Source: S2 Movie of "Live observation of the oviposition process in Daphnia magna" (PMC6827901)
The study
The authors film live water fleas (Daphnia magna) laying eggs, both parthenogenetic (subitaneous) eggs and resting eggs, and use stained sections to examine the eggs during and after laying.

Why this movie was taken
It is the closer view of a parthenogenetic egg being laid, to go with a whole-animal stereo-microscope movie. Females kept at low density so that they reproduce only by parthenogenesis were moved, after molting, to a petri dish with a little M4 medium. An Olympus IX81 light microscope was focused on the egg canal, the passage by which an egg leaves the ovary. It is a single greyscale transmitted-light view with no fluorescent marker and no stain mentioned. The movie is a series of snapshots: 18 frames, of which only about 6 are distinct. No clock, scale bar or labels are visible in the first and last frames, and the frame interval is not stated. The paper's labels are on the matching figure, not on these frames, so which structure is which is not marked here.

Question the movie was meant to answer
What can be seen of a parthenogenetic egg, in shape and position, while it is being laid?

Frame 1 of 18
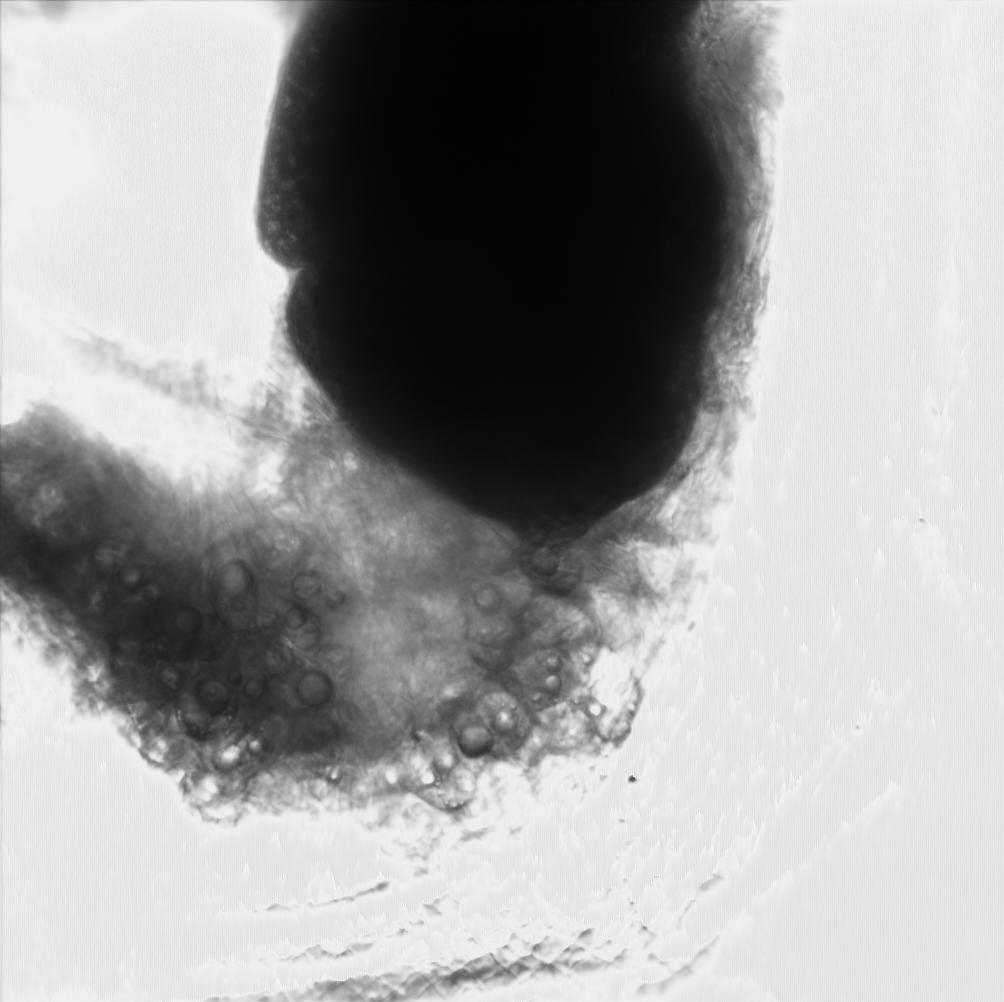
The system is the posterior ovary of a parthenogenetic *Daphnia magna* female, where yolk-filled eggs wait to pass through the egg canal into the brood chamber under the carapace. In daphniids, the paired ovaries flank the gut, and each opens at its rear end through a narrow canal. After the molt, ripe eggs are passed out one after another, and unfertilized subitaneous eggs then develop in the chamber. An egg wider than the canal has to deform to get through, so the movie asks how far its shape yields and where it sits on the way.

At this moment the ovary is probably still packed with mature eggs. The large opaque mass blocks transmitted light, as dense yolk and lipid would, and only its thin granular margin lets light through. A sharp cleft indents one side, perhaps where two eggs abut or the ovarian wall folds inward. The mass narrows toward its lower end, a plausible site for the canal, but nothing is labelled and the canal itself cannot be identified with confidence. The paler tissue beyond holds round droplets, probably lipid in fat cells, and appears to continue into the bent hind body. No free egg is visible, so this single frame cannot show whether laying has begun.

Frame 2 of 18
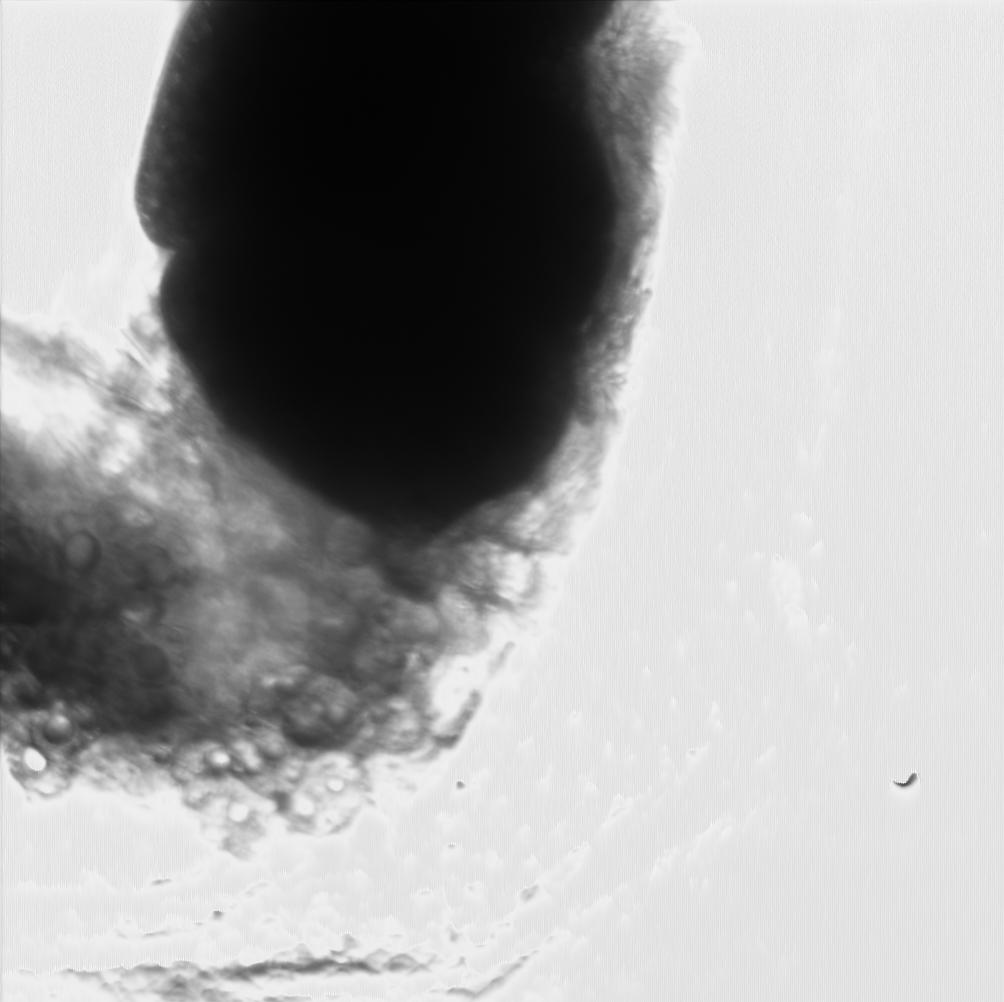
The eggs have probably not yet left the ovary. Over this interval the female's body shifted and turned by about six degrees, carrying the yolk-dense mass, its side cleft and the droplet-bearing tissue along almost as one unit. The mass keeps its breadth and tapered hind end, and no yolk stream or rounded egg has appeared beyond it. The droplets look softer, so part of the changed texture is a different focal plane rather than tissue remodelling.

The faint meshed sheet facing the hind body, plausibly her carapace, turned with the ovary. That argues against the trunk flexing inside the carapace and for the whole animal rocking or drifting, and nothing here shows the ovary squeezing its contents. A dusky strip below the tapered end persists from the first frame and moved with it, so it belongs to the animal. It is compatible with tissue around a closed canal, but that remains a guess until an egg passes there.

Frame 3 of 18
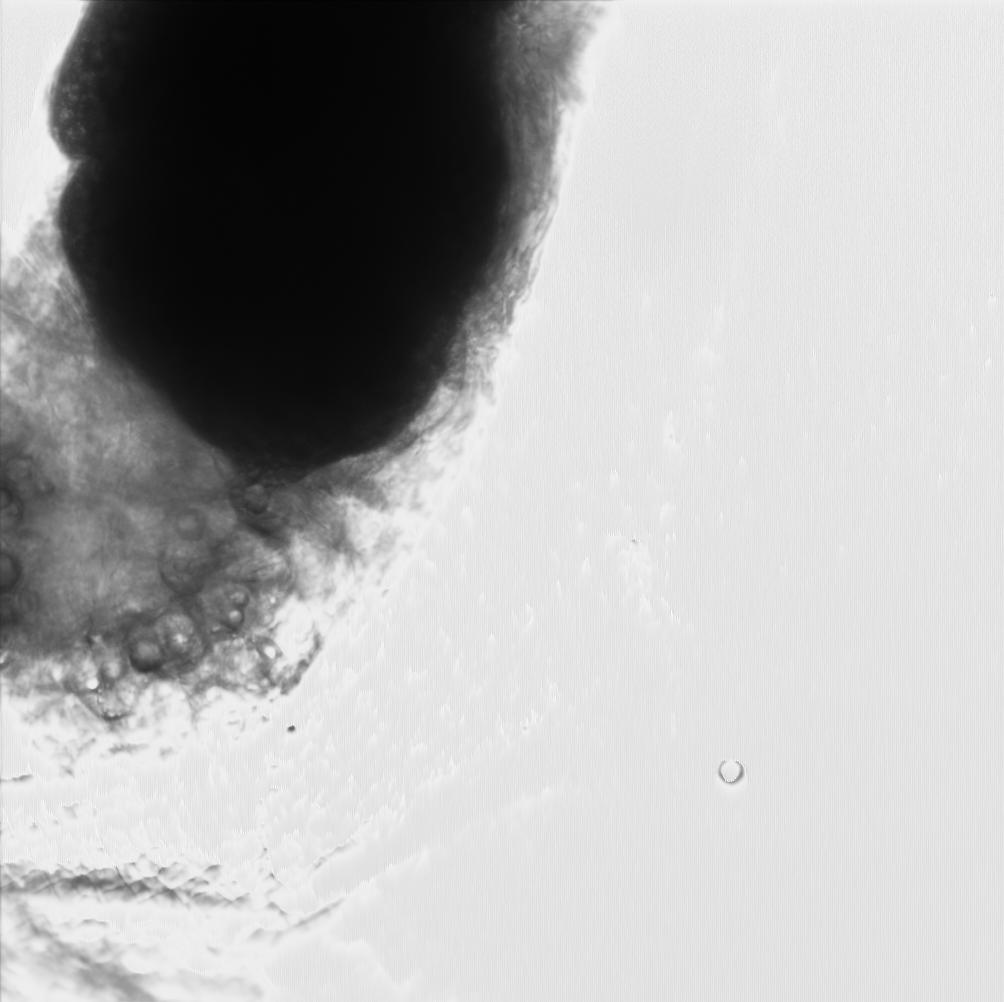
The egg still appears to be held in the ovary. The yolk-dense mass keeps essentially the same breadth, and the distance from its side cleft to its hind tip is unchanged within a few percent, so no measurable volume has passed out. The female turned by about another seven degrees in the same sense as before. The meshed sheet and the speck beside her turned with her, so the whole animal moved with her trunk held in one posture. This gives no evidence of the ovary contracting.

A sharper focal plane shows that the mass's hind tip, which looks a little blunter, meets a short, folded, darker tract containing a round droplet or cell. This is the dusky strip noted before, and it remains the best candidate for the closed canal region, though it could equally be fat tissue pressed against the ovary. The granules along the mass's margin ahead of the cleft are probably yolk or lipid at the edge of an egg.

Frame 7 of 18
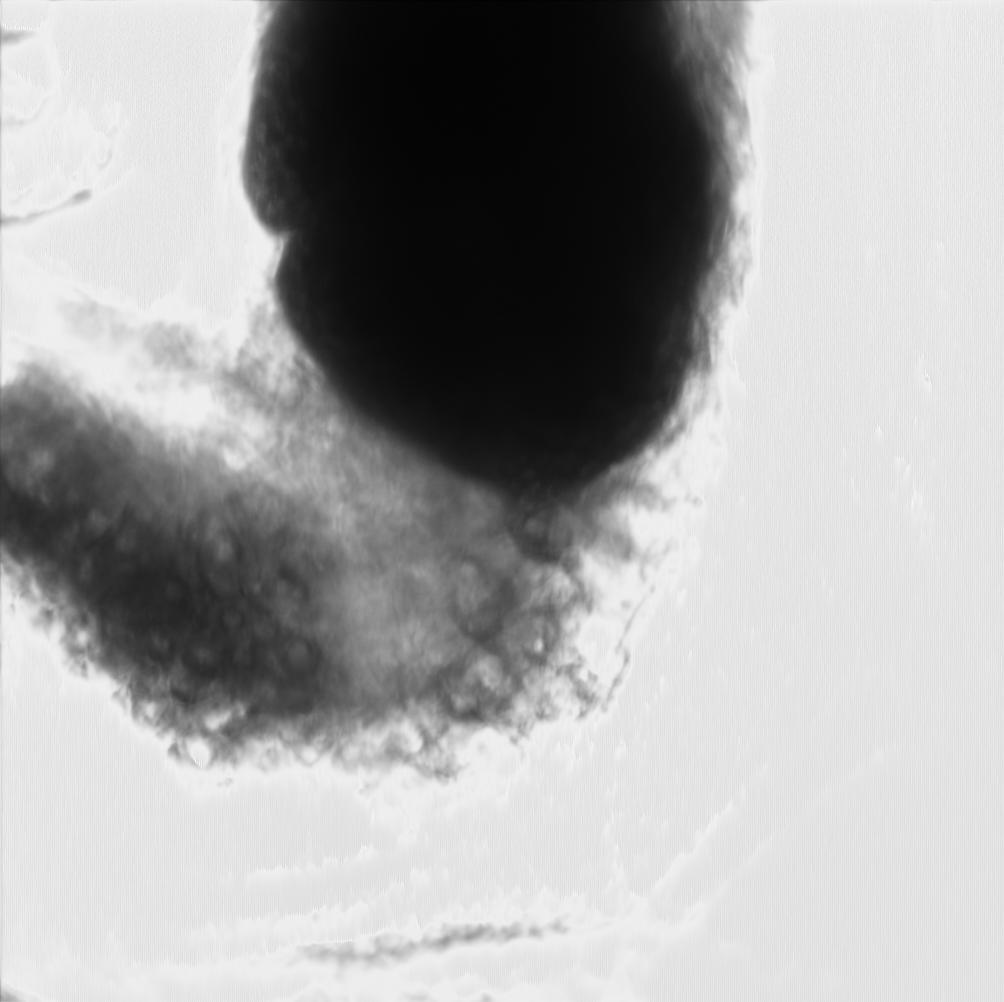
The egg still appears to be retained in the ovary. The yolk-dense mass keeps its breadth to within a few percent, as does the distance from its side cleft to its hind tip, and no opaque stream or rounded body lies beyond the tip. The folded tract and its droplet stay against that tip, so the candidate canal region shows no sign of opening.

The female held almost still at first, then swung back by about thirteen degrees, undoing her two earlier turns and returning close to her starting pose. The meshed sheet facing her hind body swung with her, so the whole animal rocked and her trunk did not bend to drive the egg. The tissue rim along the mass's outer flank looks thinner, but a slight roll of the animal or a softer focus could do that without the ovarian wall contracting.

The shift brings more of the bent hind body back into view. Its darker core is plausibly gut with its contents, and the droplets along its edge are probably fat-cell lipid. Neither resembles the uniformly opaque yolk mass, so this is not a laid egg.

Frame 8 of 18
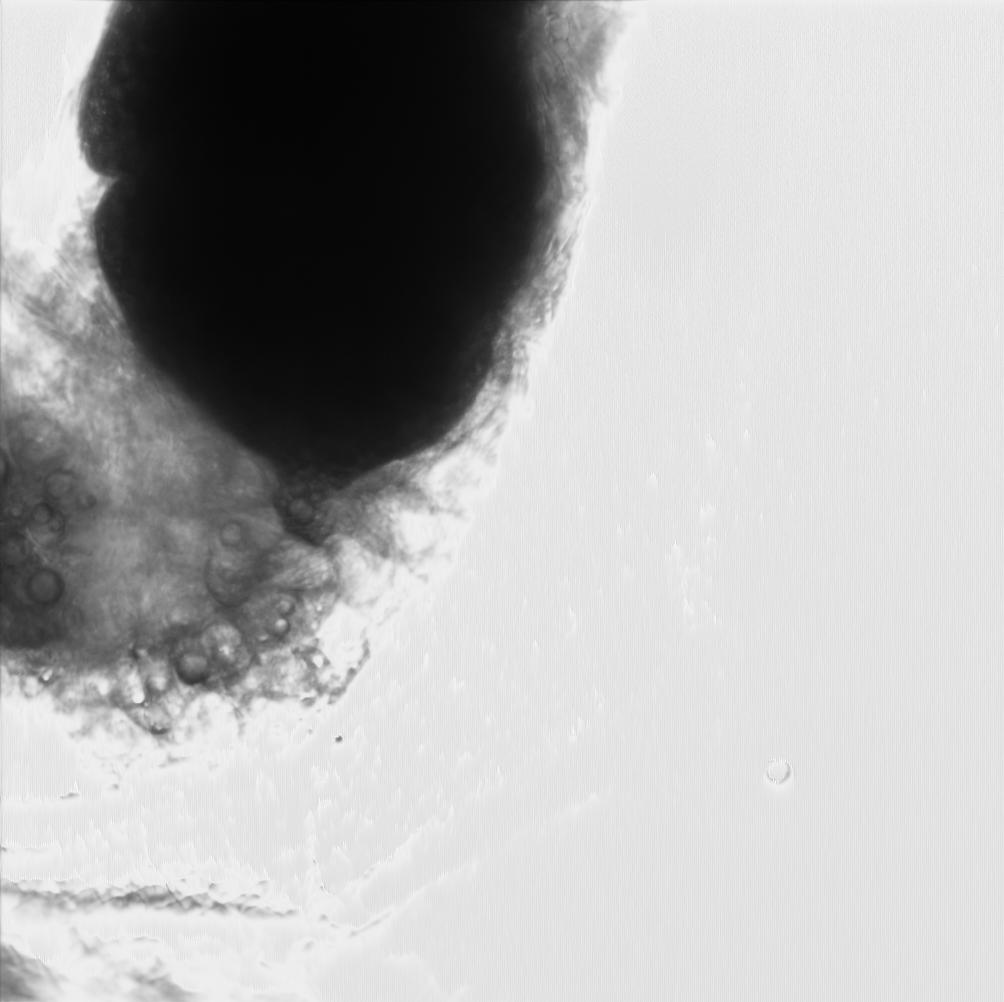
The egg still seems to be held in the ovary. The yolk-dense mass keeps its breadth and its cleft-to-tip length to within a few percent, and nothing opaque lies beyond it. The female has rocked the other way by about eleven degrees, back nearly to the pose she held before the last swing. The meshed sheet facing her hind body turned with her. This to-and-fro turning of the whole animal needs no contraction of the ovary, and it has not started an egg on its way.

Sharper focus shows the mass's hind tip grading into a short, granular, semi-transparent wedge that still holds its round droplet. This is a plausible shape for ovarian tissue funnelling into a closed canal, but no open passage is visible, and whether the granules are yolk is unclear. The outer rim again shows a full layer of droplets and fine strands, so its earlier apparent thinning was probably focus or roll. The strands could be muscle or connective tissue. The small clear sphere beside her is far too small and transparent to be an egg.

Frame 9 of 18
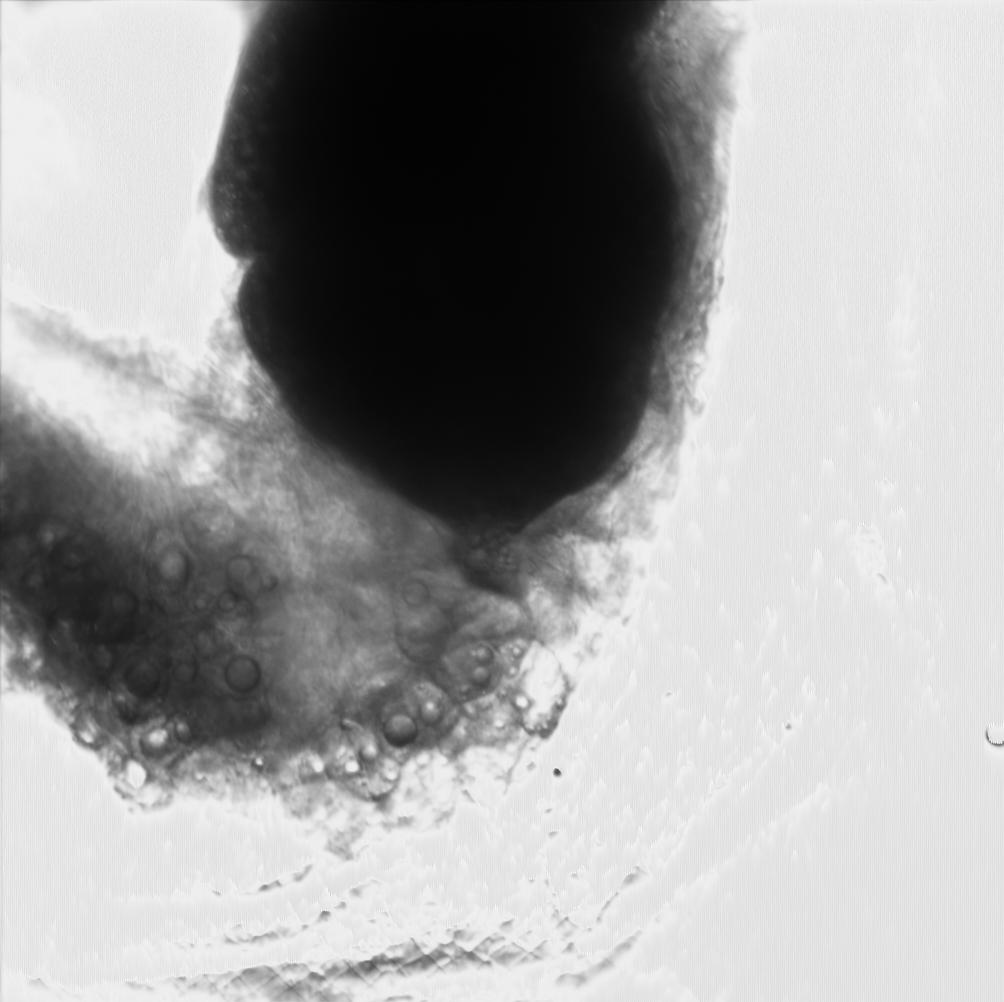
The egg remains in the ovary, and the candidate canal still shows no opening. The yolk-dense mass has the same cleft-to-tip length and nearly the same breadth, and its tip still ends in the granular wedge with no opaque thread or bulb beyond it.

The ovary, fat-cell droplets, clear sphere and a small speck all swung back together by about nine degrees, reversing the last turn and bringing the female close to her first pose. There is no sign of the trunk bending or the ovary squeezing its yolk forward.

The sheet facing the hind body again shows a sharp diamond-shaped mesh. Daphniid carapaces carry such a pattern, so this is probably the female's own carapace, which fits its turning with her each time. The brood chamber in daphniids lies dorsally under the carapace, so the clear space continuing along the ovary's outer flank, away from the bent hind body, is the likelier place for the egg to arrive. The wedge lies at the edge of that space. The fuller view of the hind body supports a gut-like dark core bordered by droplets.

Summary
In *Daphnia*, each ripe egg must squeeze through a narrow canal at the hind end of the ovary into the dorsal brood chamber. Here the ovary first holds its eggs and then begins to lay one. Through frames 1 to 11 the yolk-dense mass keeps nearly the same breadth and no egg shows beyond it. The female meanwhile rocks to and fro by 6 to 13 degrees between poses, with her carapace turning alongside, so the early changes are movement of the whole animal and not ovarian contraction.

In frame 12 a tiny rounded bud leaves the granular wedge at the ovary's hind tip, which identifies the wedge as the mouth of the egg canal. The bud is larger in frames 13 and 14. By frame 15 it is a broad bulb, and through frame 18 it grows into a long, granular sac, its visible area about three times that in frame 15. As it fills, the ovary's outline near its hind end shrinks by about 5 percent and the side cleft slides toward the canal. The movie ends with the egg still joined to the ovary. No real times are available.

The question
The movie answers it for the first part of laying. The egg leaves as a soft body: a narrow neck, then a smooth, rounded leading end that swells outside the canal. By frame 18 the emerged part is nearly twice as long as wide, and its neck is only about a quarter of its width. It curves along the ovary's outer flank, away from the bent hind body, into the space expected to be the brood chamber. This fits yolk and cytoplasm flowing through a narrow opening, the same egg being partly inside and partly outside. The movie does not show the egg breaking free or rounding up. In the study's whole-animal movie another egg also emerges as an elongated sac and then detaches. What drives the flow is not shown. In *Drosophila*, muscle sheaths around the ovary contract (PMC1526757), but nothing here tests that for *Daphnia*.

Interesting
1. The cleft keeps its place relative to the body through the rocking, then moves toward the hind tip by about a fifth of its original distance from it during frames 15 to 18. The granular lobe ahead of it follows. It may be the boundary between the departing egg and the next, which advances as the first empties. A shifting fold of ovarian wall is the alternative. The movement is clear, the identity only moderately so. A membrane dye with optical sections, or serial sections during laying, would decide.

2. The canal mouth stays narrow while the egg outside widens. The opening may therefore limit how fast the egg leaves, and egg softness may be needed to pass it. I am confident of the narrow neck, much less of a rate limit. Filming with a clock, while measuring neck width and emerged volume across eggs, plus actin staining of the canal wall, would test it.

3. The tissue beside the ovary still holds many round droplets while the eggs are full and being laid. Fat cells around the *D. magna* ovary hold one or several lipid droplets (PMC11548835), and lipid staining falls just after molting and egg release (PMC4529017). The droplets here could be reserve left after provisioning, perhaps kept for the next clutch. I am fairly confident they are lipid, not of their fate. Following stained droplets in one female from laying to the next clutch, well fed or starved, would test this.

